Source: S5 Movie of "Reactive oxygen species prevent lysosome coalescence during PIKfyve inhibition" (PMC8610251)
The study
The authors use cultured cells, mainly RAW 264.7 mouse macrophages, to ask how reactive oxygen species (ROS) from different sources affect lysosome size, number and behaviour, including when the lipid kinase PIKfyve is inhibited.

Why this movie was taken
It is one of a set of live recordings of lysosomes in RAW cells given vehicle, different ROS-inducing agents or nocodazole. Here the cells received 5 µM monochlorobimane (MCB), which targets glutathione and is used to raise ROS, for 30 min; no PIKfyve inhibitor is listed. Lysosomes (here including late endosomes and endolysosomes) were pre-loaded with the fluid-phase dye Lucifer yellow, shown in white/grey; cell outlines are not labelled. Single panel, one mid-cell confocal plane, about every 4 s for about 3 min; printed clock 0:00:00 to 0:03:02. Scale bar 7 µm. Thin lines over the image are probably lysosome tracks from the Imaris tracking software used in the paper, but the caption does not explain them.

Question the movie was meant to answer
How do lysosomes move in macrophages treated with MCB (speed, track length, displacement), compared with vehicle-treated cells filmed separately?

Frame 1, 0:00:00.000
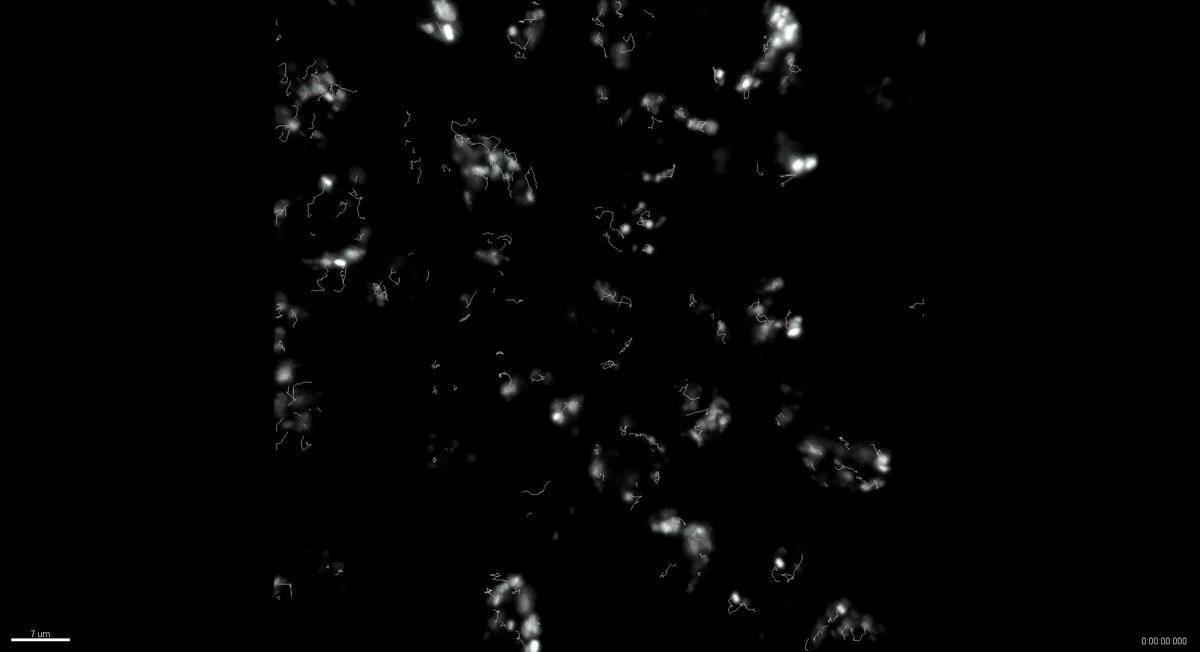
These RAW macrophages have packed their endocytosed Lucifer yellow into lysosomes and related late endocytic compartments. Macrophages drink fluid constantly, and the dye, which cannot cross membranes, travels with it to these acidic, degradative organelles. Its brightness therefore reports how much cargo each compartment holds, not its acidity or its ROS level. Lysosomes normally move along microtubules, outward by kinesins and inward by dynein, pausing and reversing, and they meet to fuse or exchange contents and then separate by fission.

MCB forms a conjugate with glutathione, largely through glutathione S-transferases, so it should use up a major antioxidant and let ROS rise. The movie asks whether lysosomes still travel normally after 30 min of this.

At the start, the cells hold many separate lysosomes alongside tight clusters whose members blur together. Some are arranged in arcs or rings around a dark interior several micrometres wide, probably the nucleus, which excludes them. Lysosomes are not visibly swollen into large vacuoles. The overlaid lines, if they are complete tracks, suggest mostly short, winding excursions of a few micrometres at most, some through places that are dark now. One still frame cannot show motion, and any MCB effect needs the vehicle cells.

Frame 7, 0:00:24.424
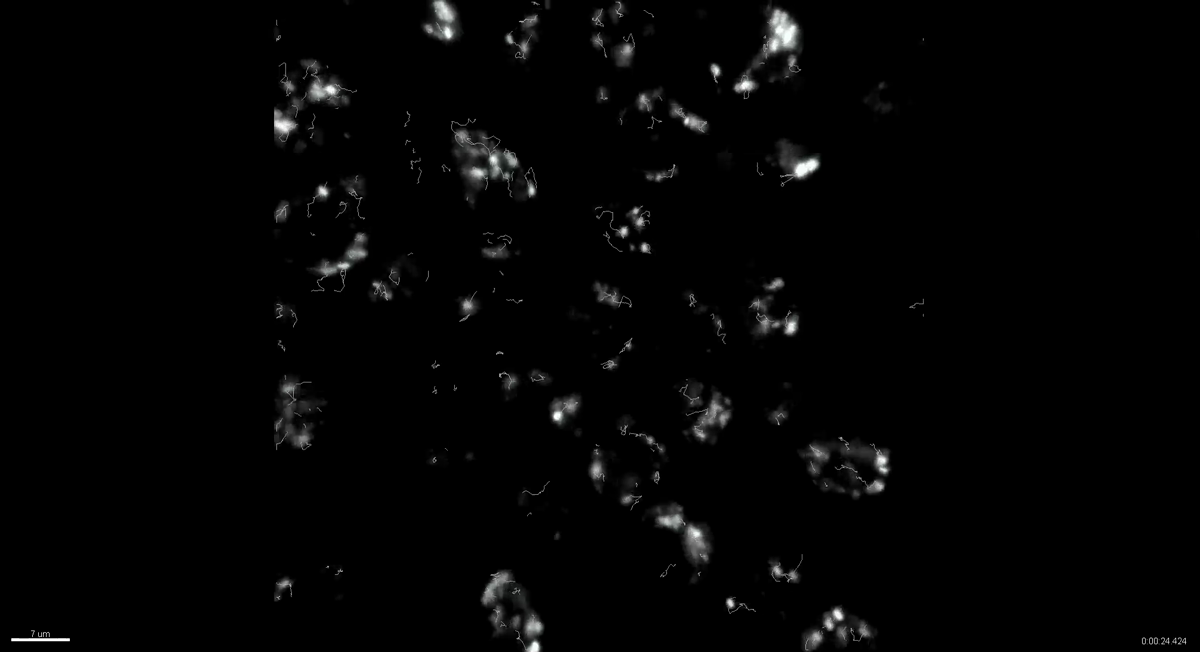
The lysosomes are moving, but mostly locally: over 24 s a typical one ends only about 0.5 µm from where it started, and most clusters shift by less than 1 µm. One bright lysosome beside a dark, probably nuclear, area creeps inward by roughly 1.3 µm along its drawn path, a net rate near 0.05 µm/s, and the arc on the opposite side of that area shifts the same way by about 0.6 µm, so part of this creep may be movement of the whole cell. Active lysosome runs in another cell type have median speeds near 0.6 µm/s (PMC3908945), so slow net progress probably also reflects pauses, reversals and tethering or crowding, although frames 4 s apart can miss brief runs.

One lysosome does make a longer directed move: in a sparse cell it brightens and follows its line for almost 3 µm in 20 s, about 0.14 µm/s, as a motor run with pauses would.

Elsewhere, a faint compartment brightens over the first half of the interval and stays bright, while others dim. Entry into or exit from the thin confocal plane could explain both; fusion that pools Lucifer yellow could also brighten one, but no clear merger is visible.

Lysosomes follow the unchanging lines, supporting the idea that these are complete tracks. Motility clearly persists under MCB; whether it is slowed needs the vehicle movie.

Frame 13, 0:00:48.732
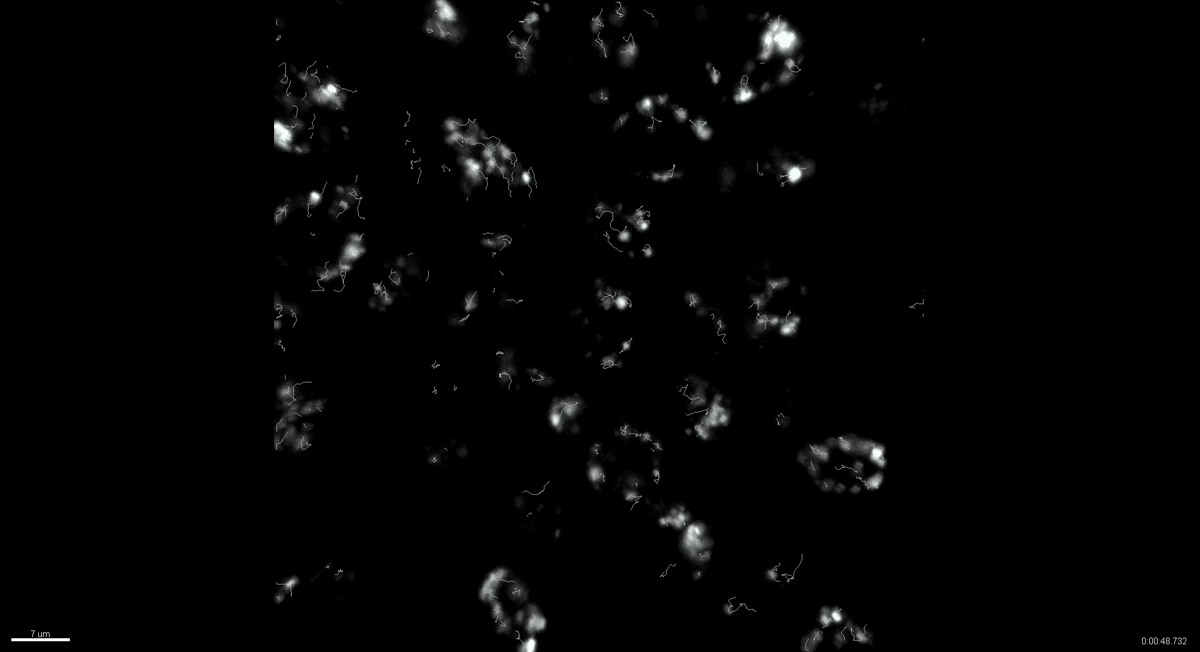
The lysosomes keep jostling locally, and several change apparent brightness within seconds. One isolated compartment brightens over about 12 s, then fades sharply in the last 8 s, leaving a faint, elongated remnant. Lucifer yellow cannot cross the membrane, so this rise and fall most simply means the organelle passed through the thin confocal plane; exocytosis or fission could also dim it, but I see no released dye or clear daughter. Another lysosome brightens within its cluster late in the interval, again without a visible merger.

The largest cluster does not hold its place: its members shift together by about 1.3 µm, and a bright lysosome at its far end travels with them by about 1.7 µm. Shared direction suggests that the surrounding cytoplasm or cell moved, adding to whatever the motors do.

A very bright, elongated body becomes compact and round, mainly within one 4 s step. That could be two neighbours overlapping or fusing, one leaving focus, or a single organelle rounding up. In another group, an elongated lysosome shifts about 1 µm and the members separate into a string, a net rate near 0.04 µm/s, close to the slow creep noted earlier. No large vacuoles have appeared.

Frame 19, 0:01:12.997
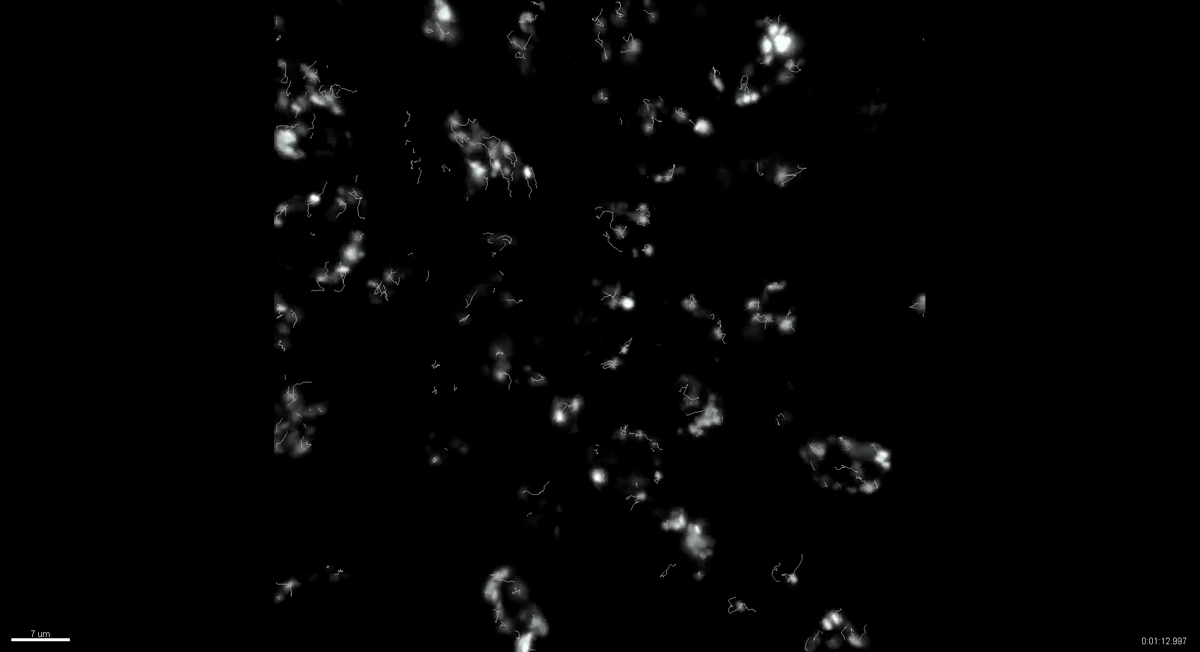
Lysosomes in one cell enter view as a group: beside a fading pair, a haze over a column several micrometres long strengthens within about 12 s while a round lysosome sharpens at its base. Haze before sharp outlines suggests that a stretch of cytoplasm tilted or moved into the focal plane.

Elsewhere lysosomes exchange positions over about 0.5 µm, as expected if short motor-driven moves are offset by reversals, tethering or crowding. The ring around a probable nucleus keeps its outline while its members shift, and one lysosome in another, sparser ring brightens late. At one end of an arc, a lysosome also brightens as its neighbours fade; movement through the focal plane explains this as well as fusion does.

The very bright, rounded lysosome fades over about 16 s while sliding more than 1 µm, leaving a dimmer, elongated remnant. Such a gradual loss during movement fits the organelle leaving focus better than the abrupt release expected of full exocytosis. Another appears at the field edge about 12 s in and stays.

A lysosome in a sparse cell travels about 2.6 µm over the interval, near 0.1 µm/s, so directed movement still occurs under MCB. Near the field edge, a bright mass spreads into several compartments, and a compact pair separates; these may be fission products or lysosomes that merely touched. No vacuolation is obvious.

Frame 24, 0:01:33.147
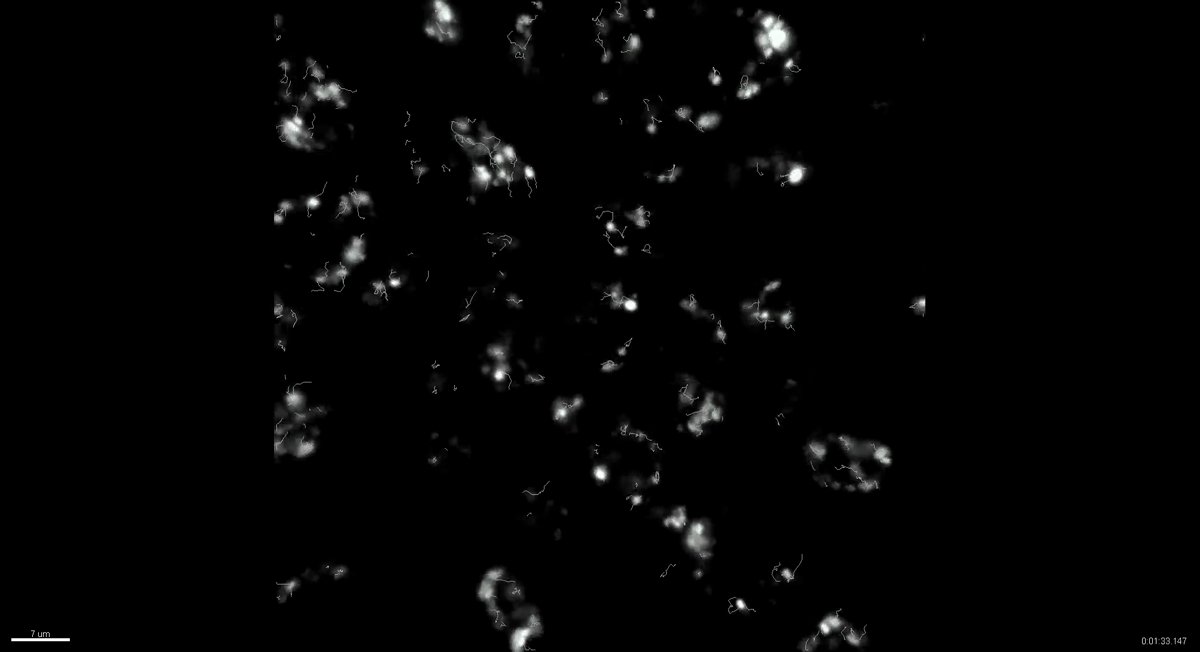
The very bright lysosome that faded earlier comes back: from a faint smear it regains full brightness over about 12–16 s while moving back nearly 2 µm, and ends close to where it was before. An organelle that had emptied its dye outside could not refill so quickly, so its disappearance was most likely a trip out of the thin confocal plane; this assumes that it is the same organelle.

Lysosomes in several other cells also come into view or brighten within the first 8–12 s and mostly stay bright, while others dim or blur. Total in-plane dye signal rises by about 8%. Lucifer yellow cannot be made inside the cells, and I see no partner merging with these lysosomes, so entry into the plane is more likely than new loading or fusion. A slight focus drift could add to changes that occur in separate cells at nearly the same time.

One lysosome brightens progressively while its centre shifts about 1 µm along its cluster, a net rate near 0.06 µm/s, again slow for sustained motor transport. In a crowded group, blurred members resolve into several round lysosomes, whereas a compact body elsewhere becomes dimmer and elongated. Regrouping of touching organelles fits both, although fission or tubulation is possible in the second.

The nuclear-sized ring keeps its outline, and no large vacuoles appear.

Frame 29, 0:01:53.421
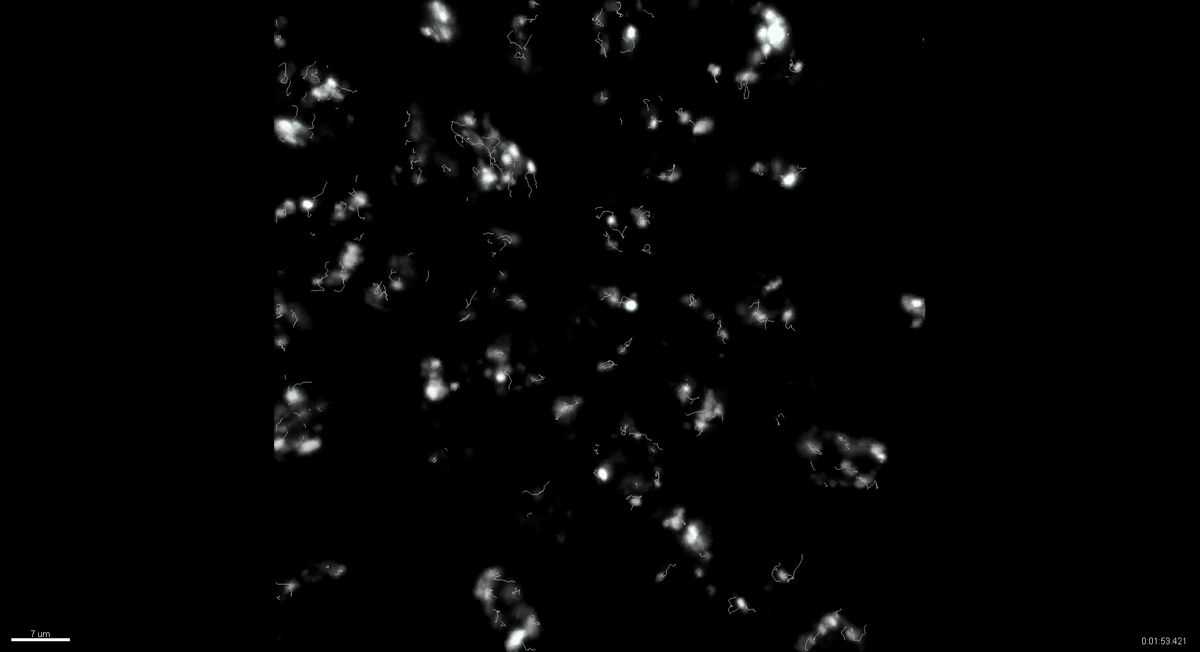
The largest change is a whole group of lysosomes emerging together in one macrophage, probably carried into the focal plane as a unit. Where there were only traces, a faint haze appears within 4 s, grows brighter over about 12–16 s, and sharpens into a chain of compartments about 5 µm long with a small neighbour beside it. Haze before sharp outlines fits organelles arriving from above or below, not sudden uptake or fusion. Such coordinated movement suggests the cytoplasm or cell body shifted, perhaps through actin-driven shape change. Total in-plane signal rises by nearly 10%, so focus drift could contribute, although several isolated lysosomes elsewhere stay sharp.

In a nearby cell, a bright lysosome fades into a haze, the reverse pattern. At the field edge, a lysosome group brightens and extends about 1 µm further into view, which could reflect organelle or cell movement.

The large ring shifts by almost 1 µm as a whole. A lysosome that was faint inside it brightens and moves further in, and a lower rim member moves toward it, while other lower members dim. Lysosomes therefore now lie across part of the interior in this plane, leaving a smaller dark gap beside them. Most other clusters only jostle locally.

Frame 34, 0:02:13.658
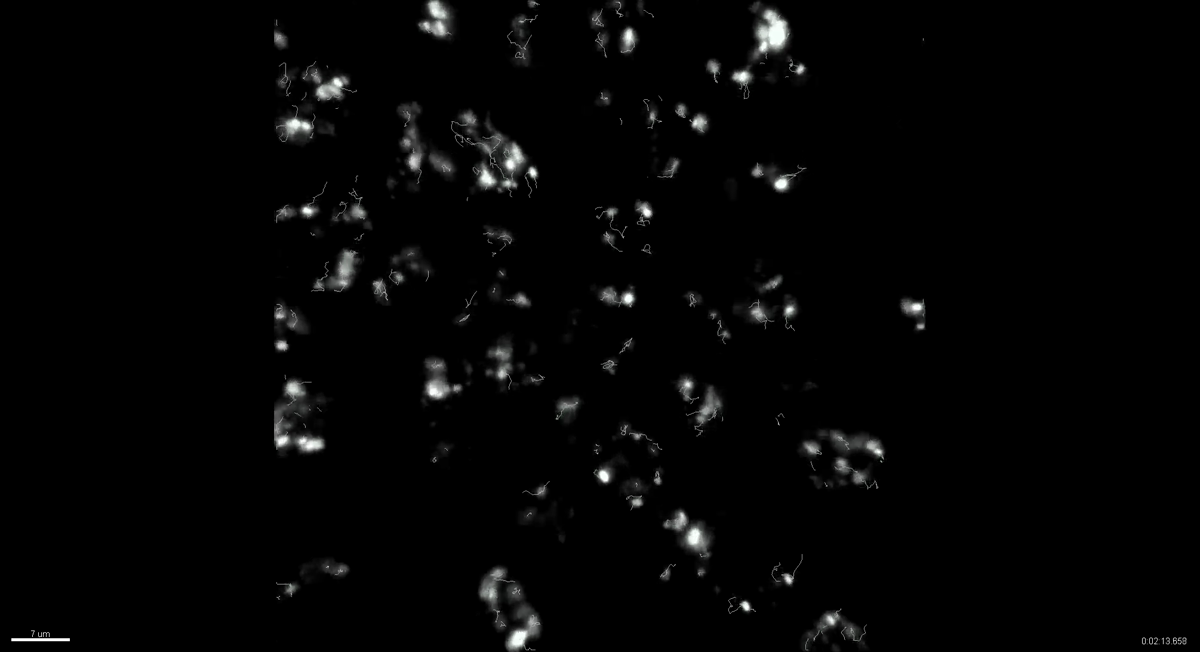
Another group of lysosomes enters view together, probably because this part of the cytoplasm moved into the focal plane. Beside the largest cluster, a column of compartments stays faint for about 12 s, brightens within the next 4 s, and then sharpens into a chain several micrometres long, with a dim neighbour brightening alongside. Such near-simultaneous gain again argues against fusion, which would pool dye between particular partners. The neighbouring large cluster stays bright and nearly fixed, so a focus change across the whole field is less likely, though local tilt or drift remains possible.

Elsewhere, a lysosome group at the field edge becomes compact and bright, then dims and separates again within about 20 s, consistent with transient overlap or contact rather than lasting fusion. Another crowded mass resolves into brighter, distinct bodies. In the large ring, lysosomal signal persists across the interior, beside the smaller dark gap.

In one macrophage, lysosomes on both sides of a dark, probably nuclear, area shift about 0.8 µm in the same direction. Separate organelles moving in step suggest that the cell body or its cytoplasm is moving and carrying them. Individual net moves elsewhere are mostly near 0.5 µm and rarely approach 2 µm, without obvious vacuolation under MCB.

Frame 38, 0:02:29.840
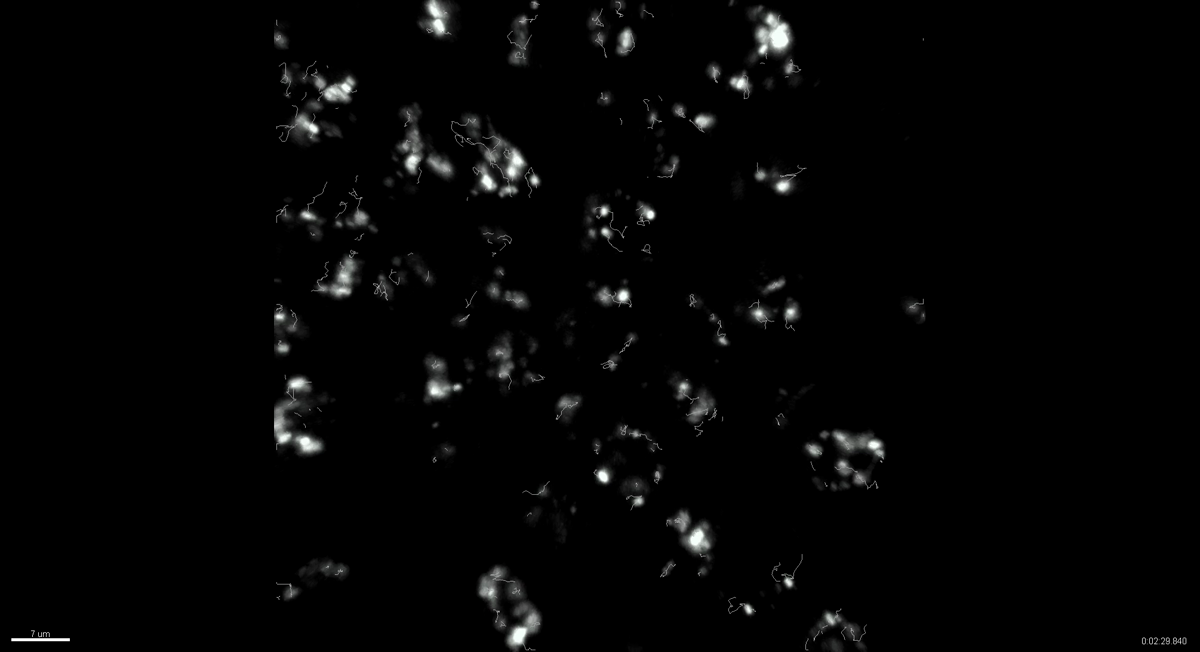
Lysosomes are still being carried through the focal plane in small groups, with opposite changes in different cells. In one macrophage, two lysosomes brighten and round up over about 8–12 s while fainter neighbours emerge beside them in the last 4–8 s. Across the field, a bright pair at the edge fades mostly between about 4 and 12 s, leaving a faint trace. Simultaneous gain and loss argues against one uniform focus shift; local cytoplasmic movement or tilt is more likely. The chain that entered last time stays, and its oblong neighbour brightens further.

In the former ring, the lysosomes become brighter and sharper, especially along the upper rim, but members persist inside around a small dark gap. That gap could be a lysosome-free pocket or part of the nucleus; it does not by itself show a vacuole.

A blurred column resolves into several bodies, and a nearby pair swings from side by side to oblique, moving roughly 1 µm, again local rearrangement without a long run or clear fusion.

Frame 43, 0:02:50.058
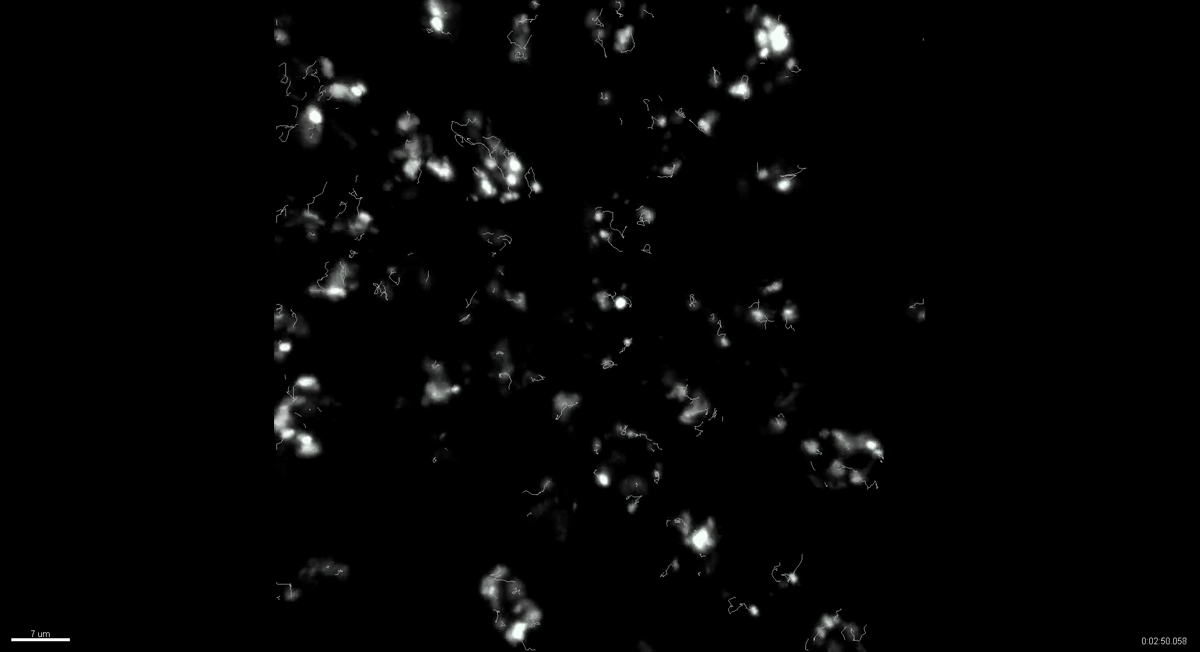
Lysosomes continue to reshape their clusters by short moves, with some members sharpening while others leave the focal plane. In one cell near the field edge, an elongated bright body becomes compact and round over about 12 s, then shifts roughly 1 µm away from a dim, oval neighbour. A lysosome rounding up or two overlapping lysosomes could produce this, and the dim neighbour may simply lie out of focus; neither fusion nor fission is resolved. Close by, one cluster's end member separates as a distinct round lysosome while another sharpens beside it.

In a central cell, a bright lysosome stays compact and creeps about 1 µm, near 0.05 µm/s, as its partner dims. The column that resolved last time fades again, as does a pair in another cell, so those appearances were probably passages through focus.

The former ring softens, but its small dark gap neither grows nor multiplies, giving no sign of progressive vacuolation under MCB.

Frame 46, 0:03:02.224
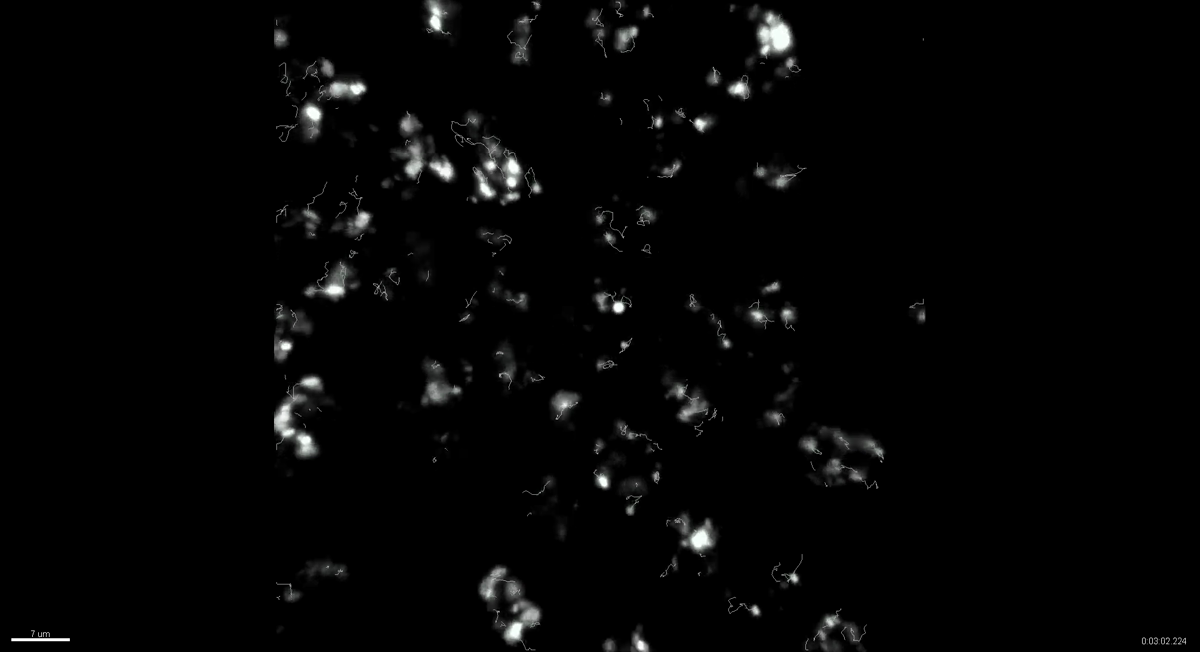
The lysosomes end the recording still shuffling locally while small groups pass through the focal plane. In the large ring, the bright rim members blur and fade together over about 8–12 s, and the dark gap loses its contrast with them. That fits the group moving out of focus better than simultaneous secretion. It also makes the gap unreliable evidence of either a vacuole or a nucleus. A bright lysosome in another cell fades to a haze, while a group at the field edge brightens in the last 4–8 s, again arguing against a uniform focus shift.

The compact lysosome in the central cell stays bright and creeps about 0.6 µm, still near 0.05 µm/s.

After 3 min, lysosomes remain motile under MCB without obvious vacuolation or clear fusion. Not every territory was fixed: in one macrophage, lysosomes on both sides of the dark area have moved together by about 4 µm since the start, and bright members of the largest cluster have moved 3–4 µm. This shared displacement, about 0.02 µm/s on average, probably reflects moving cells or cytoplasm as much as motor transport. Passage out of this thin plane shortens tracks, whereas such carriage lengthens displacement, so any ROS effect must come from comparison with similarly filmed vehicle cells.

